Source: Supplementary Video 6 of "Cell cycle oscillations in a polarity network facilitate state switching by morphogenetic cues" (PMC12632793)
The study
The authors examine how PAR polarity proteins behave over the cell cycle in early C. elegans blastomeres, and use drugs, mutants, optogenetics and modelling to test how cells respond to polarity cues.

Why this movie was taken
It characterises an optogenetic "knocksideways" tool. The embryo expresses PAR-6::GFP::LOV and TOMM-20::ePDZ::Halo, a mitochondrial anchor; blue light is meant to tether PAR-6 to mitochondria, and its removal to free it. Blue light is applied acutely and then removed. Midsection confocal view. Left: PAR-6::GFP::LOV. Middle: mScarlet-I::PKC-3, the kinase of the anterior PAR group. Right: the same PKC-3 signal background-subtracted (bg-), in a colour scale, apparently yellow for high and dark blue for low. The left panel is black in the last frame, probably because GFP is not imaged without blue light. The printed clock, apparently minutes, runs 0.00' to 26.75', about 15 s per frame. No scale bar is visible.

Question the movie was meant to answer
Does the distribution of PKC-3 change when blue light is applied to control PAR-6 and then removed, and if so where and when?

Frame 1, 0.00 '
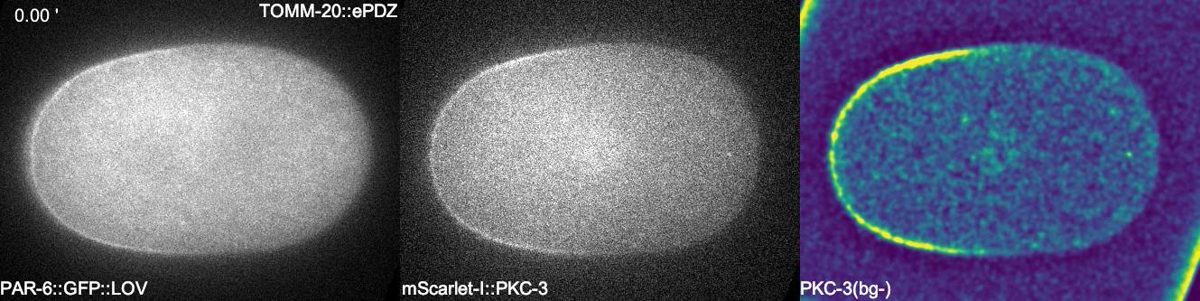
This is a one-cell C. elegans zygote that has already polarized: PKC-3 lines the cortex of one half, which marks that end as anterior, and falls off sharply near mid-length on both sides. PAR-6 is an adaptor that binds PKC-3; from other work each needs the other to reach the membrane, and stable binding also needs PAR-3 and CDC-42 [PMC5563072]. There, PKC-3 phosphorylates posterior PAR proteins and displaces them, while PAR-1 and PAR-2 keep the anterior group out of the posterior. Both anterior proteins exchange between membrane and cytoplasm, so the domain is a steady state that depends on continued rebinding.

The experiment exploits that exchange. Blue light should open LOV so that it binds ePDZ on mitochondria, capturing PAR-6; PKC-3 carries no LOV tag, so any response would report its dependence on PAR-6.

For now the system looks nearly unperturbed. PAR-6 is faintly enriched along the anterior cortex, and its large cytoplasmic pool is finely diffuse in the close-up, with no clear mitochondrial pattern. Imaging GFP itself delivers blue light, so capture has probably only just begun. No furrow is visible. PKC-3 is about 12% higher in the cell centre than just around it; an intact interphase nucleus would be expected to exclude it, so the nuclear envelope has probably already become permeable and the zygote is probably in mitosis, with PKC-3 slightly enriched in the spindle region.

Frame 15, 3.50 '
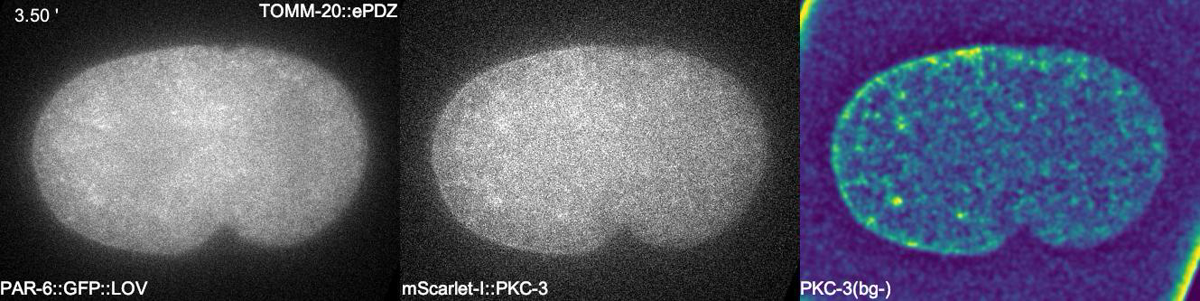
PKC-3 is leaving the anterior cortex as PAR-6 is captured in the cytoplasm. PAR-6's cortical rim fades while patches gather in the anterior cytoplasm, around a dimmer centre that is probably the spindle region, which excludes mitochondria. The patches therefore probably mark PAR-6 on mitochondria, although the anchor itself is not shown.

PKC-3's continuous cortical band thins from about 1 minute, slightly earlier at the anterior pole than along the flanks, then fragments, leaving a weak, broken line by 3.50', strongest along one flank. PKC-3 puncta appear in the anterior cytoplasm, suggesting some is carried along with PAR-6. The posterior cortex gains no comparable band, and the embryo's total PKC-3 signal hardly changes, so this is net membrane loss rather than a shift of the domain or bleaching. Without a dark control, a cell-cycle contribution remains possible.

Division proceeds. The central PKC-3 excess fades over the first two minutes while the same region becomes poor in PAR-6, either because the spindle enters anaphase or because the complex is being drawn onto mitochondria outside it. Shallow notches appear at about 3.0', and by 3.50' a furrow ingresses mainly from one side, slightly nearer the posterior. The zygote was therefore probably in mitosis at the start, and its asymmetric division plane may have been set before PKC-3 was depleted.

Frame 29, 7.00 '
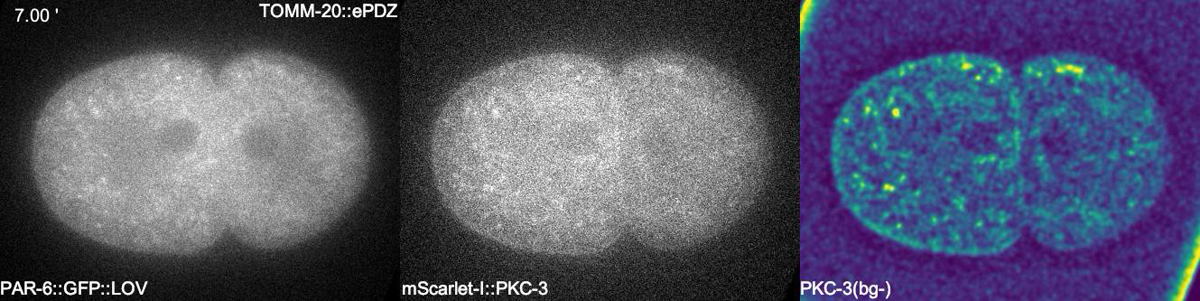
The zygote completes cytokinesis while PKC-3 stays largely off the cortex, so division itself does not restore the anterior domain while PAR-6 is being captured. A second furrow ingresses opposite the first from about 4 minutes. By 6.50–7.00' a boundary separates a larger anterior AB cell from a smaller P1, so the size asymmetry survives, as expected if spindle position was set before PKC-3 was lost.

Nuclei reform near the new boundary from about 5.25–5.75' as areas that exclude PAR-6, marking mitotic exit. The broader dim zone on the anterior side of AB's nucleus is probably centrosomal cytoplasm with few mitochondria.

PKC-3 remains in scattered puncta, mostly in AB, with only a weak, broken cortical rim. From about 4.75' its puncta clearly coincide with PAR-6 patches, which strengthens the case that the two are captured together. A bright PKC-3 patch builds up in P1 beside one furrow between about 5.5' and 7.00'. It lies just beneath the cortex and overlaps PAR-6 puncta, so it is probably captured complex on nearby mitochondria rather than anterior cortex inherited by P1.

A faint PKC-3 line appears at the AB–P1 contact, but it barely exceeds the cytoplasmic texture and two apposed membranes would double a weak signal, so it need not mean recruitment.

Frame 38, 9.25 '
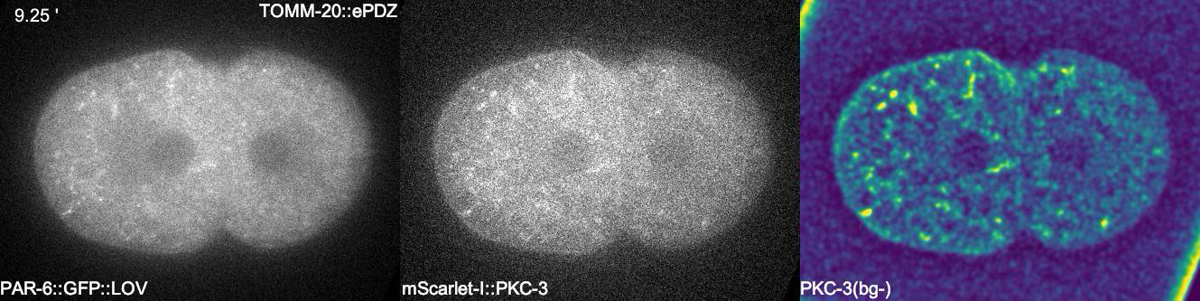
Both daughters are now in interphase, and PAR-6 capture continues to hold PKC-3 in the cytoplasm. The reformed nuclei become rounder and clearer, with AB's visibly enlarging, and both exclude PAR-6 and PKC-3.

In AB, PKC-3 gathers into more, brighter clumps and short streaks, and their match with PAR-6 patches tightens. By 9.25' several coincide: one beside the nucleus on the P1 side, one running inward from the flank, and one near the anterior cortex. This strengthens the case that PKC-3 is carried with PAR-6 onto mitochondria, whose elongated shape and clustering would explain the streaks.

P1's patch beside the furrow breaks up into smaller puncta by about 8.0–8.5' that still overlap PAR-6, so it was not a new cortical domain. The PKC-3 line at the AB–P1 contact is no stronger than the surrounding cytoplasmic texture. Only a weak rim remains, mainly on AB. AB still holds more PKC-3 than P1, probably reflecting unequal inheritance. The notch between the cells becomes shallower on one flank, probably as they press together; the separate nuclei give no sign of failed division.

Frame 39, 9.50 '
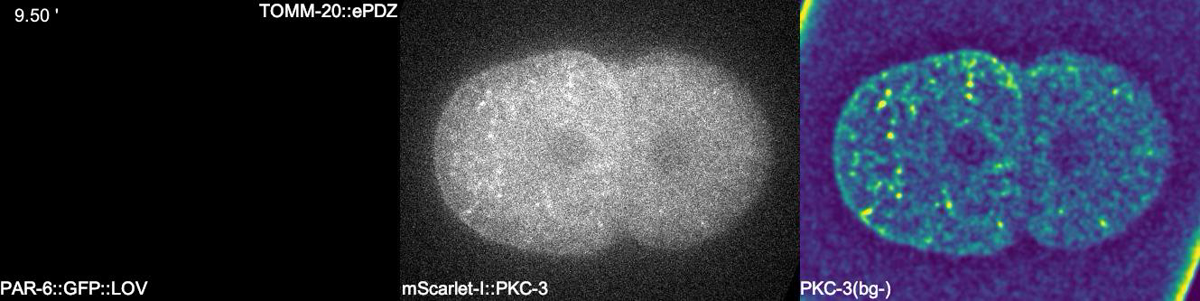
Blue light has now been withdrawn, so the system is probably entering its release phase, but PKC-3 has not yet visibly responded. The PAR-6 panel goes black because GFP is no longer excited, not because PAR-6 has been lost; from here PKC-3 is the only readout of where the complex goes.

PKC-3 is still held mainly in AB's cytoplasm as puncta and short beaded rows, several close to where they lay 15 s earlier, and both interphase nuclei still exclude it. AB's cortical rim remains weak and broken, and the faint line at the AB–P1 contact is within frame-to-frame variation.

This lag is expected: in the dark, LOV must refold and let go of ePDZ, which in other work takes tens of seconds to minutes depending on the variant, and freed PAR-6 with PKC-3 must then diffuse and rebind membrane. This frame is therefore effectively the captured-state baseline against which any recovery can be judged.

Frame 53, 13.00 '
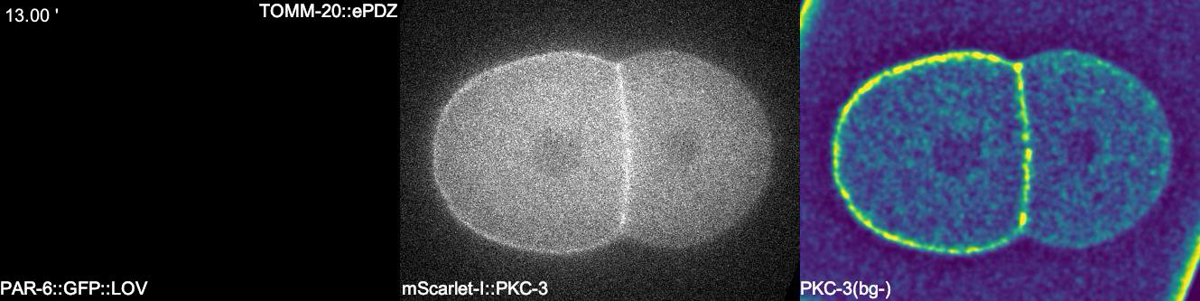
PKC-3 returns to the cortex once the trap is released, overwhelmingly in AB. Its puncta fade by 10.00' and are nearly gone by about 11.25', while a line builds at the AB–P1 contact and along one AB flank from about 10.25–10.75'. The rim becomes nearly continuous around AB by about 11.75', then strengthens through 13.00'. Loss of puncta before most cortical gain fits LOV releasing PAR-6, which in other work reverts with a half-life of about 50 s [PMC7811173], with freed PAR-6–PKC-3 then diffusing and rebinding membrane, although PAR-6 itself is unseen.

P1's outer cortex gains only a faint rim, so release does not simply load all membranes equally. AB probably kept a permissive cortex, while posterior PARs may still limit PKC-3 in P1; P1's smaller PKC-3 share could also contribute. The contact far exceeds twice P1's rim, arguing for real recruitment. It could be on AB's side, or partly on P1's, if P1 sets up its own anterior domain against AB; the two apposed membranes cannot be told apart here.

From about 12.5–13' the contact also begins to bow toward P1, so AB's surface tension or pressure may rise relative to P1's as PKC-3 returns. Recovery occurs without division and with both nuclei still visible, though cell-cycle progression could assist it.

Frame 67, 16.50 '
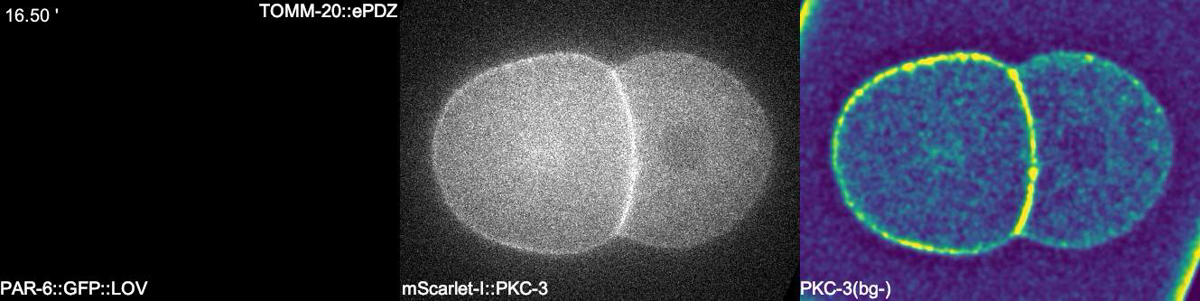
AB enters mitosis with its PKC-3 cortex already restored. PKC-3 is still excluded from AB's nucleus at 15.75', the exclusion is nearly gone by 16.00–16.25', and by 16.50' the same region is brighter than its surroundings. The nuclear envelope has therefore probably become permeable, letting PKC-3 mix in; the excess may reflect enrichment in the forming spindle region. P1's nucleus still excludes PKC-3, consistent with the normal lag of P1 behind AB.

AB's outer rim changes little, apart from slight weakening at the anterior pole by 16.50', so most of its recovery preceded nuclear breakdown. This does not exclude help from mitotic kinases, which rise earlier. PKC-3 at the AB–P1 contact builds by roughly a quarter into a thicker, more continuous line. P1's outer cortex also gains a faint, fairly even rim, reaching about a third of AB's gain by 15–16', so P1 is not fully closed to PKC-3, but the strong AB–P1 difference is maintained.

The contact's bow toward P1 deepens slightly and levels off by about 15', before AB's nucleus disappears. Because it developed in mid-interphase, mitotic rounding alone does not explain it; AB may simply be stiffer or under higher pressure than P1.

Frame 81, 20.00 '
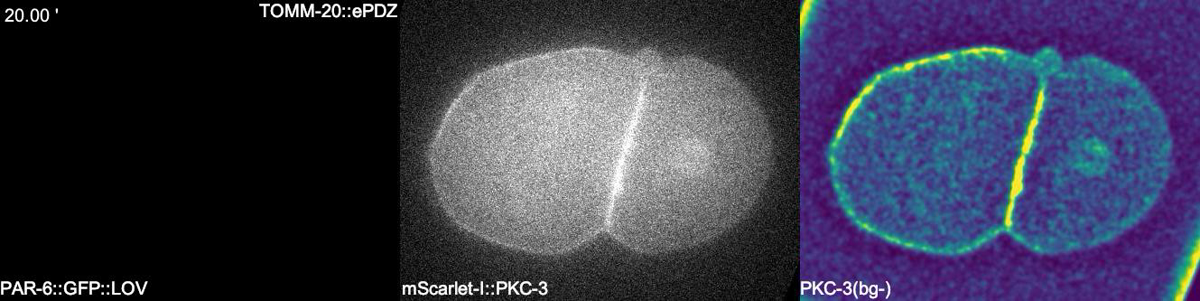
AB goes through mitosis while P1 enters it, and AB's restored PKC-3 domain starts to become uneven. AB's central PKC-3 excess persists to about 18.25' and disperses by 18.75', probably as its spindle enters anaphase. P1's nucleus still excludes PKC-3 at 18.25', loses that exclusion by about 19.00' and is enriched by 19.50'. It thus repeats AB's sequence just under 3 minutes later, supporting nuclear envelope breakdown. In other work, zygotes that lack PKC-3 activity give daughters that divide together [PMC5563072], so the difference between AB and P1 was probably already set before PKC-3 left the cortex.

AB's outer rim thins gradually, most clearly on one flank, while the opposite anterior flank stays stronger and the AB–P1 contact holds steady. This may reflect cell-cycle-dependent unbinding or cortical flow; uniform bleaching would not spare those regions. P1's outer cortex falls back to a very weak rim as P1 enters mitosis.

The contact stays bowed until about 19.50', then straightens and tilts together within 30 seconds as AB changes shape. AB's elongating, skewing spindle probably drives this, although no furrow is clear. A small PKC-3-poor bulge at one edge of the contact is probably a transient bleb.

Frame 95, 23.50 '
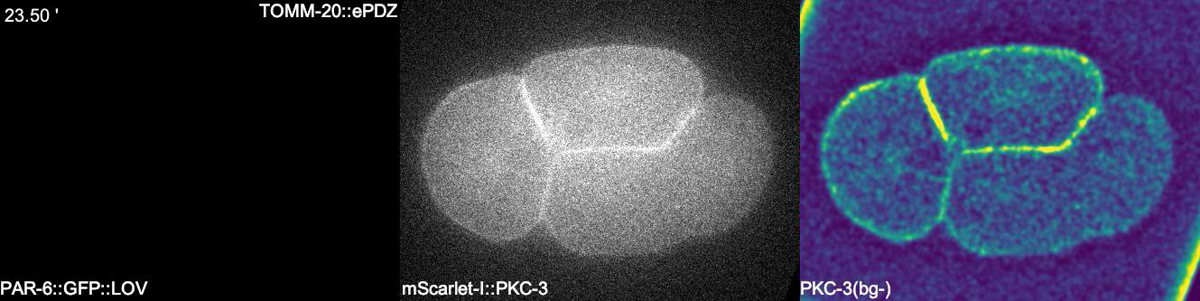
AB divides and shares its restored PKC-3 with both daughters, so recovery after release survives a full mitosis. A notch appears on AB's anterior flank at 20.50' and ingresses almost wholly from that side, reaching the P1 contact by about 23.50'. It separates ABa from ABp, while ABp slides posteriorly over P1; the elongating, skewed spindle confined by the eggshell probably drives this.

PKC-3 concentrates at the notch by 21.25' and lines the advancing furrow, while the outer rims of both daughters weaken. Paired membranes account for part of this brightness; cortical flow into the furrow could add more.

PKC-3 stays strong at the ABp–P1 contact but falls at the ABa–P1 contact between 21.25' and 22.25', possibly through stretching, local flow or unbinding.

P1's central PKC-3 excess disperses by about 21.75' and the cell elongates, suggesting anaphase, though its furrow is not clear. Its outer cortex remains weak, so the AB–P1 difference persists.

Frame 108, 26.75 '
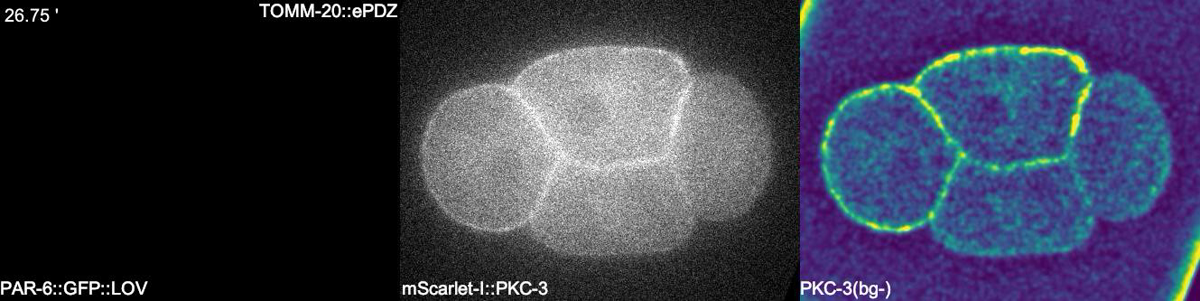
P1 completes its division into EMS and P2, and the released PKC-3 is redistributed within the AB daughters. A notch opposite ABp appears by 23.75' and deepens from about 24.00', and a faint boundary separates EMS from P2 by about 26.0'. P1's daughters have only weak PKC-3 rims, so low cortical PKC-3 persists in this lineage. Small zones that exclude PKC-3 reappear first in ABp at about 24.25' and then in ABa, and both are clear by 25.75', marking nuclear reformation and mitotic exit. The four cells lie in the normal diamond, whereas in other work loss of PKC-3 activity in the zygote gives a chain [PMC5563072].

PKC-3 falls by about a third at the new ABa–ABp contact by 25', then changes little, while ABp's outer cortex strengthens and ABa's rim becomes more continuous. Loss of furrow enrichment after cytokinesis contributes, but the outward bias also resembles the radial polarity known from this stage, where the RhoGAP PAC-1 inactivates CDC-42 at contacts [PMC6776615]. The ABp–EMS contact weakens slightly too, whereas ABp–P2 stays strong, so clearance from contacts is incomplete or uneven.

Over the whole movie, PKC-3's cortical localization reversibly follows PAR-6 capture, with recovery restricted largely to AB and its daughters; a dark control would be needed to separate cell-cycle effects.

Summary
PAR-6 brings the kinase PKC-3 to the membrane, and both exchange with cytoplasm, so the anterior domain depends on continued rebinding. At 0.00' PKC-3 lines the anterior cortex of a polarized zygote that is probably already in mitosis. As blue light acts, PAR-6's rim fades into cytoplasmic patches, probably mitochondria. PKC-3's band thins from about 1' and breaks up, leaving a weak, broken rim by 3.50' and puncta that coincide with PAR-6 from about 4.75' on.

The zygote still divides into a larger AB and smaller P1 by 7.00', probably because spindle position was set before depletion. After light is withdrawn (about 9.50'), PKC-3 puncta fade and are nearly gone by about 11.25'. Its rim is nearly continuous around AB by about 11.75' and strong by 13.00', while P1's outer cortex gains only a faint rim that peaks around 15–16'. AB enters mitosis around 16' and P1 just under 3 minutes later. PKC-3 persists at AB's cortex, though unevenly, and passes to ABa and ABp. At 26.75' four cells are present in the normal diamond, with PKC-3 weak on the outer cortex of EMS and P2.

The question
Yes: PKC-3 changes both ways. Under blue light it leaves the zygote's anterior cortex for cytoplasmic puncta (0.00' to 3.50') and stays largely off through division (7.00', 9.25'). After release it returns within about 1–3 minutes to AB's outer cortex and the AB–P1 contact (10.00–13.00'), but only faintly to P1's outer cortex.

The movie answers where and when PKC-3 moves clearly, but why only partly. Capture is inferred, because the mitochondrial anchor is not shown, and PAR-6 is unseen after release. The PKC-3 puncta persist for a frame or two after GFP excitation stops, so they are not GFP signal leaking into the PKC-3 channel. The first loss coincides with mitotic exit and the return with interphase, so without a dark or no-anchor control, cell-cycle effects cannot be separated. This is one embryo.

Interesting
1. PKC-3 returns far more to AB than to P1, whose outer cortex gains about a third as much, after minutes of near absence. AB and P1 may keep a difference independent of cortical PKC-3, such as posterior PARs in P1, although AB also inherited more PKC-3. Their staggered division and the normal four-cell arrangement, which zygotes lacking PKC-3 activity do not show [PMC5563072], point the same way. Moderately confident. Test: image PAR-2 or PAR-1 during capture, and repeat the release after depleting them.

2. PKC-3 builds at the AB–P1 contact until about 17' and holds there to 20.00' while parts of AB's outer rim thin, yet by 26.75' it has fallen by a third at the ABa–ABp contact and is still strong at ABp–P2. Contacts may differ in cue, in timing of clearance, or in which partner carries the PKC-3. The pattern is clear; its cause is uncertain. Test: image PAC-1 and active CDC-42, label PKC-3 in one partner only, and compare unperturbed embryos.

3. PKC-3 fills the former nuclear region after probable envelope breakdown, in AB (16.50') and then P1 (20.00'), and shows a similar central excess in the zygote at 0.00'. It could bind spindle components, or simply enter a space that excludes organelles; soluble tubulin also concentrates in the nuclear volume in meiotic oocytes [PMC11222656]. The enrichment is confident; a function is speculative. Test: co-image tubulin and an inert mScarlet, and depolymerize microtubules.

